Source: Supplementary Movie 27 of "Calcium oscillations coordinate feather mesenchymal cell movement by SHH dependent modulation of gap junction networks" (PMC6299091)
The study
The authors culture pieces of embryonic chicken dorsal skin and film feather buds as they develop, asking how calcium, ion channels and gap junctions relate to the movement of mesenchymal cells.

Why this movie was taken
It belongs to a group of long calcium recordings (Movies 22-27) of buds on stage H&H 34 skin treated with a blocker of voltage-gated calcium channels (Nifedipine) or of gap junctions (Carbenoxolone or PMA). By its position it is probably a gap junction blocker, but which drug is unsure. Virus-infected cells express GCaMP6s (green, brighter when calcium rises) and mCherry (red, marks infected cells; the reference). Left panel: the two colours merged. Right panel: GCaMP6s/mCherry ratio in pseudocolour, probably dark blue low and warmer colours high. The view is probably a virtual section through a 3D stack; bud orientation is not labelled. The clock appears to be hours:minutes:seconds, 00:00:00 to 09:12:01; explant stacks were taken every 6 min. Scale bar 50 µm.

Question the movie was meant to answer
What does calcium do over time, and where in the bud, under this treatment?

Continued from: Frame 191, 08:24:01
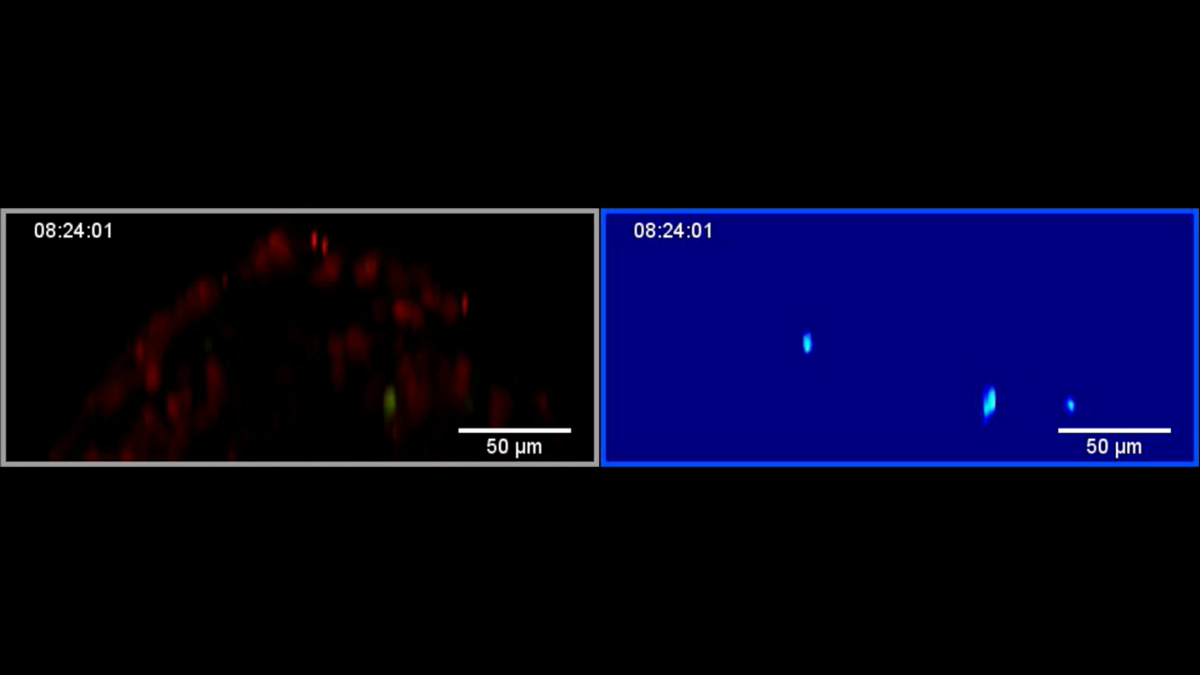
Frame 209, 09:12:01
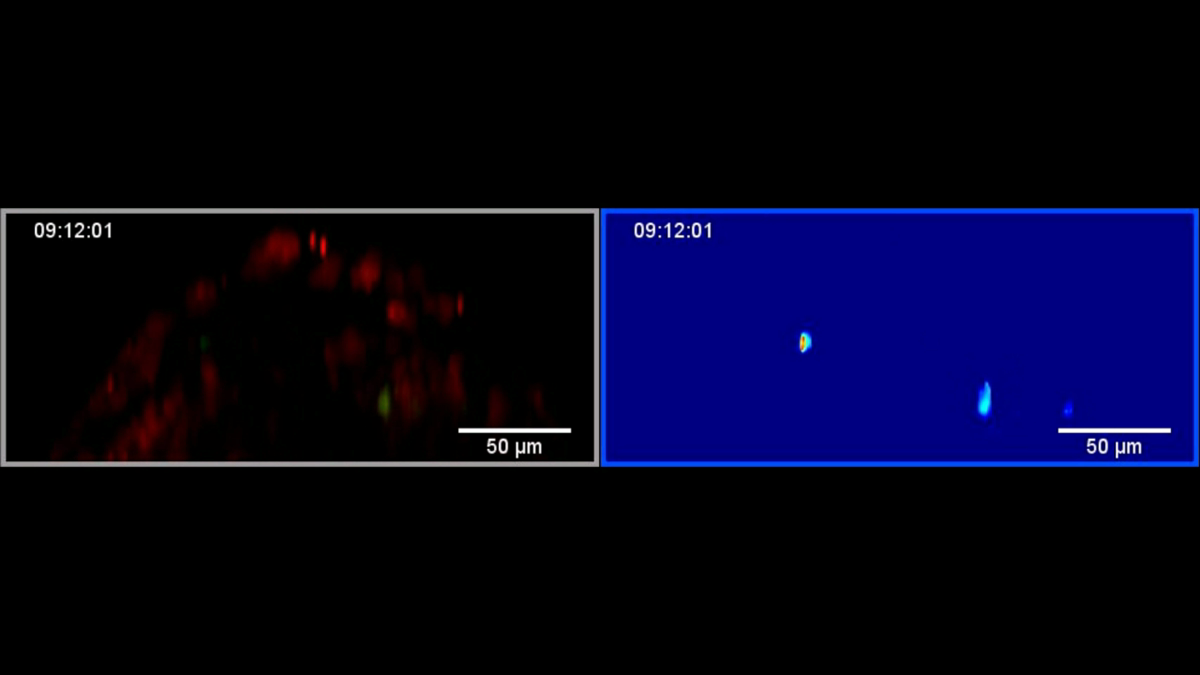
Calcium now rises in a tight local cluster. Between 08:40 and 08:48, a mesenchymal cell about 8-10 µm outward from the persistently high first cell switches on along roughly 18 µm of its length. It peaks at 08:56 with the strongest ratio there, falls by 09:04 and is undetectable by 09:12. mCherry already marked its position, so a real calcium transient is likelier than a cell arriving.

A weaker arc on the core side follows nearly the same time course, either a third cell or thin processes, and at 08:56 a very faint rise also touches a marked cell about 40 µm away in the core. Residual gap-junction coupling, a secreted signal such as ATP, or a shared local stimulus could synchronise them. With stacks 8 minutes apart, no order of spread can be resolved.

The first cell never returns to baseline, and the opposite-side responder stays elevated; its tiny hot spots may be ratio noise. The outward cell flickers and ends weak.

On the quiet flank, the bright mCherry cell loses its compact profile by about 08:48-08:56 and the surface arc shortens, so cells there spread or leave the section. No bud-wide wave or tissue advance accompanies the burst, so coordination, if any, reaches only a few cells.

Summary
In a feather bud, mesenchymal cells move as the dome elongates. Calcium entry can be linked to that movement, and gap junctions can coordinate calcium between neighbours. This recording probably blocks those junctions. One flank climbed in phases: its lower end rose about 7 µm in the first 40 minutes, paused, then advanced some 17 µm up and over the dome from about 01:28 to 03:44, and had nearly stalled by 04:56. A shared sideways slide of the outer bud accompanied this from the start, so tilting, explant drift or passive deformation could explain part of it. The GCaMP6s/mCherry ratio in this section stayed at its floor meanwhile.

The first calcium rise was a brief transient at 04:24 in one deep cell. From 05:44 the same place, probably the same cell, rose again and stayed high to the end, though its profile shrank. A cell nearer the core rose at about 06:32, fluctuated, and fell by 07:36. An outward cell flickered, and an opposite-side cell rose clearly by 07:44. A tipward neighbour fired a strong transient at 07:52, and at 08:48-09:04 one or two cells beside the first rose together. Most marked cells stayed silent, and no bud-wide wave or renewed advance accompanied these events.

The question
The movie answers partly. In this section calcium was undetectable for almost four and a half hours, rose once at 04:24, and from 05:44 rose in a few scattered cells. Most responders lay deep on one side of the bud; one lay about 80 µm away on the other. The 04:24, 07:52, 07:12 and 09:12 frames show this sparse pattern. Their timing was mostly independent, apart from local bursts.

Movies 25 and 26 share this clock and the times and places of these rises, so they are almost certainly other views of the same bud. In Movie 26, a small spot about 70 µm away, outside this section, flickered from 00:08 to about 04:56, so the early quiet does not hold for the whole bud.

Movie 21, a similar section that precedes the drug group and is probably untreated, shows a broad continuous layer of raised calcium under a silent outer layer from about 00:48. The sparse pattern here is thus probably treatment-related. It does not prove loss of coupling: the drug is uncertain, each condition is one bud, labelling is patchier here, Movie 24, another section from the blocker group, is also sparse, and carbenoxolone blocks IP3-evoked calcium release and depolarises mitochondria in endothelium [PMC9328419]. Unlabelled orientation prevents assigning responders to an anterior or posterior side.

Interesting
The flank advanced while calcium in this section was undetectable, and later calcium rises brought no advance. Movement may need only small or brief calcium signals, or the flank may be carried passively, or its surface cells may be epithelial rather than mesenchymal. Confidence is moderate for the timing, low for the cause. Faster volumetric imaging with tissue landmarks, an epithelial marker and calcium chelation would test this.

The first responder fired briefly at 04:24, recovered, then stayed high for about 3.5 hours as its visible profile shrank. It could be a cell that later fails, or one with persistent channel entry or store release. The elevation is fairly certain, its meaning is not. A death marker, drug washout and blockers of each calcium source would separate these.

The burst near 08:56 suggests that neighbours can still share a signal, through residual junctions, secreted ATP or a common stimulus. Movie 26 supports this: at 08:56 about five new spots light within roughly 40 µm of the first cell, most of them unseen in this section. Confidence is moderate that several cells rose together, low for the mechanism. Second-scale imaging, dye transfer and purinergic blockers or apyrase would test it.

